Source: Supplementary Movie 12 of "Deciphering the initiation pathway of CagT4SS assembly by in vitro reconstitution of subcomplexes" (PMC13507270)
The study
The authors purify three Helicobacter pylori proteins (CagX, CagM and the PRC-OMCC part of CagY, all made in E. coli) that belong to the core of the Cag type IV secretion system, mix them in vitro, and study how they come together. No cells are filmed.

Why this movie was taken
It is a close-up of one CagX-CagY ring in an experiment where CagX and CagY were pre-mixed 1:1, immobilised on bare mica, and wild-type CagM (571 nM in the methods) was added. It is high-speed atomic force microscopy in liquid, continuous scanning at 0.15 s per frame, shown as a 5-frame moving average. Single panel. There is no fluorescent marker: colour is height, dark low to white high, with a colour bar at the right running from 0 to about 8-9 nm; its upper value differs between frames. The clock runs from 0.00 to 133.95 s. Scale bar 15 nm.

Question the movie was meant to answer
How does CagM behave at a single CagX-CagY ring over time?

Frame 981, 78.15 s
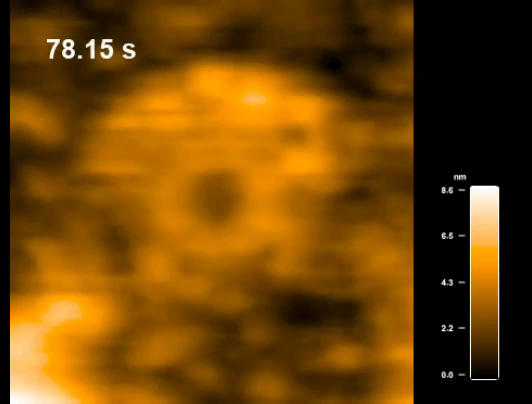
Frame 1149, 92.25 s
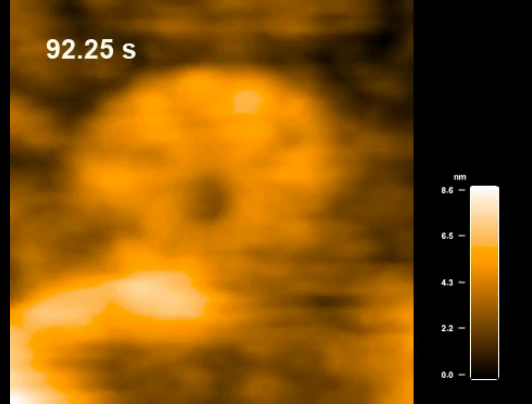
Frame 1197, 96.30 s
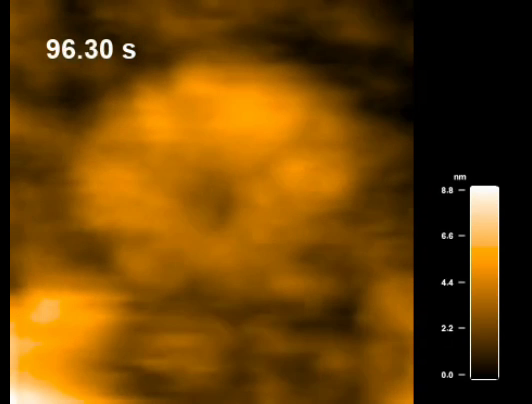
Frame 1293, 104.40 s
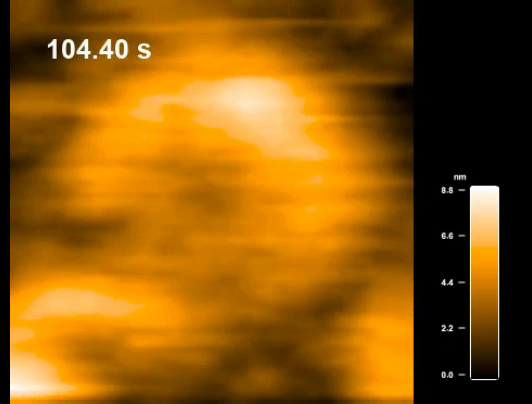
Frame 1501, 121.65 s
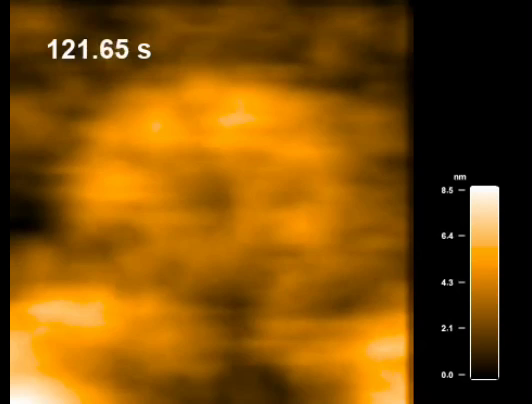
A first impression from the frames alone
Lasting refilling happens at segments next to occupied rim, while the isolated base does not hold protein. After the long lopsided state, the flank nearer the mass refills at 86-90 s and the side flank at 104-107 s. Both adjoin the filled upper rim, and both stay filled for tens of seconds. The base lies in the middle of the empty half. It holds protein for only about a second at 30 s, and gains nothing lasting from bulky contacts at 76 and 92 s. This fits growth from existing edges, so CagM may bind cooperatively rather than only to CagX-CagY. Unequal scaffold sites or a poorly exposed base could look the same. There are only two lasting gains to judge from.

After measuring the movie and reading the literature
Ring refills beside occupied segments; mostly already reported
On one bacterial secretion-system ring, two patches of lost CagM protein came back for long periods next to protein still in place, but one arrived as a single large arc, the bare base had held protein earlier, short-lived returns also favoured such places, and the paper already measures this neighbour effect.

The movie follows one CagX-CagY ring while CagM lobes leave and rejoin its outer rim. The first reader saw lasting refilling only beside the filled upper rim, none at the bare base, and suggested cooperative binding.

What fails comes first. Over the whole movie, being beside occupied rim does not mark out lasting gains: 8 of 10 lasting and 9 of 11 short gain events were adjacent. With the paper's seven sectors, edge preference of gains is within chance (lasting 4 of 4, 2.7 expected). The base is not an inherently poor site: it was occupied at 4-10.5 s and partly until about 16 s. The 76 s body touched the lower-right flank, beside filled rim, and left almost nothing, so only the 92 s contact tested the base.

Both named gains are real. With height measured against the ring's own inner ring, the left flank rose about 1.2 nm at 87 s and stayed; the right flank rose about 2.2 nm after 104 s and partly decayed. The right gain did not visibly creep from the edge. It began over about 60 degrees within 0.3 s, under a tall arc that also covered filled rim. The 0.75 s smoothing could hide faster zippering, and pore tracking was interpolated during this event.

Loss gives the firmer neighbour effect. Of 19 loss events, 18 adjoined an empty site (4.9 expected); with seven sectors, 11 of 12 (5.2 expected). At 34-36 s an arc shortened in order from its free end. The exception, at 11 s, opened four sectors of a complete ring at once. Blur and jitter at arc edges add to these counts. What holds neighbours together is not tested here; tip force and crowding remain possible contributors.

The source paper already reports the main idea: 22.0% against 5.2% binding probability beside occupied and unoccupied sectors on six CagX-CagY rings, granular exchange in this movie, and preformed ring-like binding and tip perturbation in the review reply. Main Figs 5b and 6 could not be opened; Suppl. Figs 4, 24, 25 and 26 were seen and do not show this pattern. Independent work shows scanning can break very strong bonds.

What remains is small and comes from one ring: loss from arc ends, and one arc-sized arrival. None of the five other movies could be scored by site. The next test is neighbour-conditioned loss in the authors' raw kymographs, under different scan directions and forces.

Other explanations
1. A preformed arc docks and part of it stays (about 60% for the 104 s event; compatible with cooperativity). For: simultaneous onset at 90-150 deg, body overlying filled rim; authors say CagM often binds CagX-CagY as a preformed ring-like assembly. Against: the left gain is about one lobe; tracking was interpolated during the event. Count: 1 lasting example in the claimed window.
2. Unequal or damaged scaffold at the base (about 20%). For: base empty for about 100 s after 32 s; inner ring lower there beyond 8 nm; Suppl. Fig. 26e shows C-shaped incomplete CagX-CagY rings on bare mica, and Movie 10 shows a CagX-CagY ring breaking under continuous scanning. Against: the base was filled early and the inner ring at 6 nm is level all round. Later loss of outer parts of the scaffold is not excluded.
3. Tip removal or crowding by neighbouring aggregates (about 35% as a contributor). For: authors state scanning perturbs CagM; aggregates lie close. Against: a plain tip effect predicts no end-first loss, though a directional push could.
4. Chance placement of the two gains (about 20%). Expected adjacency of two random blocks is about 0.1 by rough geometry (inference), but the 7-sector event test cannot exclude it.
5. Scale change or drift: rejected for the two lasting gains (inner-ring reference; pore re-tracked before and after).

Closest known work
Nearest: PMC13507270 (source paper, opened). Same proteins, ring type and neighbour-conditioned binding, on 6 rings. Left as new: only neighbour-conditioned loss, one arc arrival and one ordered end loss, in one ring.
PMC7496922 (opened): HS-AFM scanning detaches even biotin-streptavidin; explains why losses here may be tip-driven; no ring and no cooperativity.
Seen as titles/abstracts only: PMC7511236 (CagM structure), PMC11024343 (no organised outer membrane cap without CagM or CagT), PMC5684232 (HS-AFM of proteasome alpha7 disassembly), PMC7914567 (FtsZ filament growth by HS-AFM).

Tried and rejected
A wide annulus (13-18 nm) made the base look occupied at 36-55 s and after 100 s; this signal strengthens outwards at 200-230 deg and is probably the aggregate. First pore tracking with a wide search failed early and was replaced. Fourier analysis gave no clean lobe number (orders 8, 4, 7, 9), so none is claimed. Threshold events at 201-227 deg near 104 s are not read as binding, although they stay in the event counts as a non-adjacent gain. "Adjacency predicts lasting gain" was tested and rejected: 8 of 17 adjacent and 2 of 4 non-adjacent gains lasted more than 5 s.

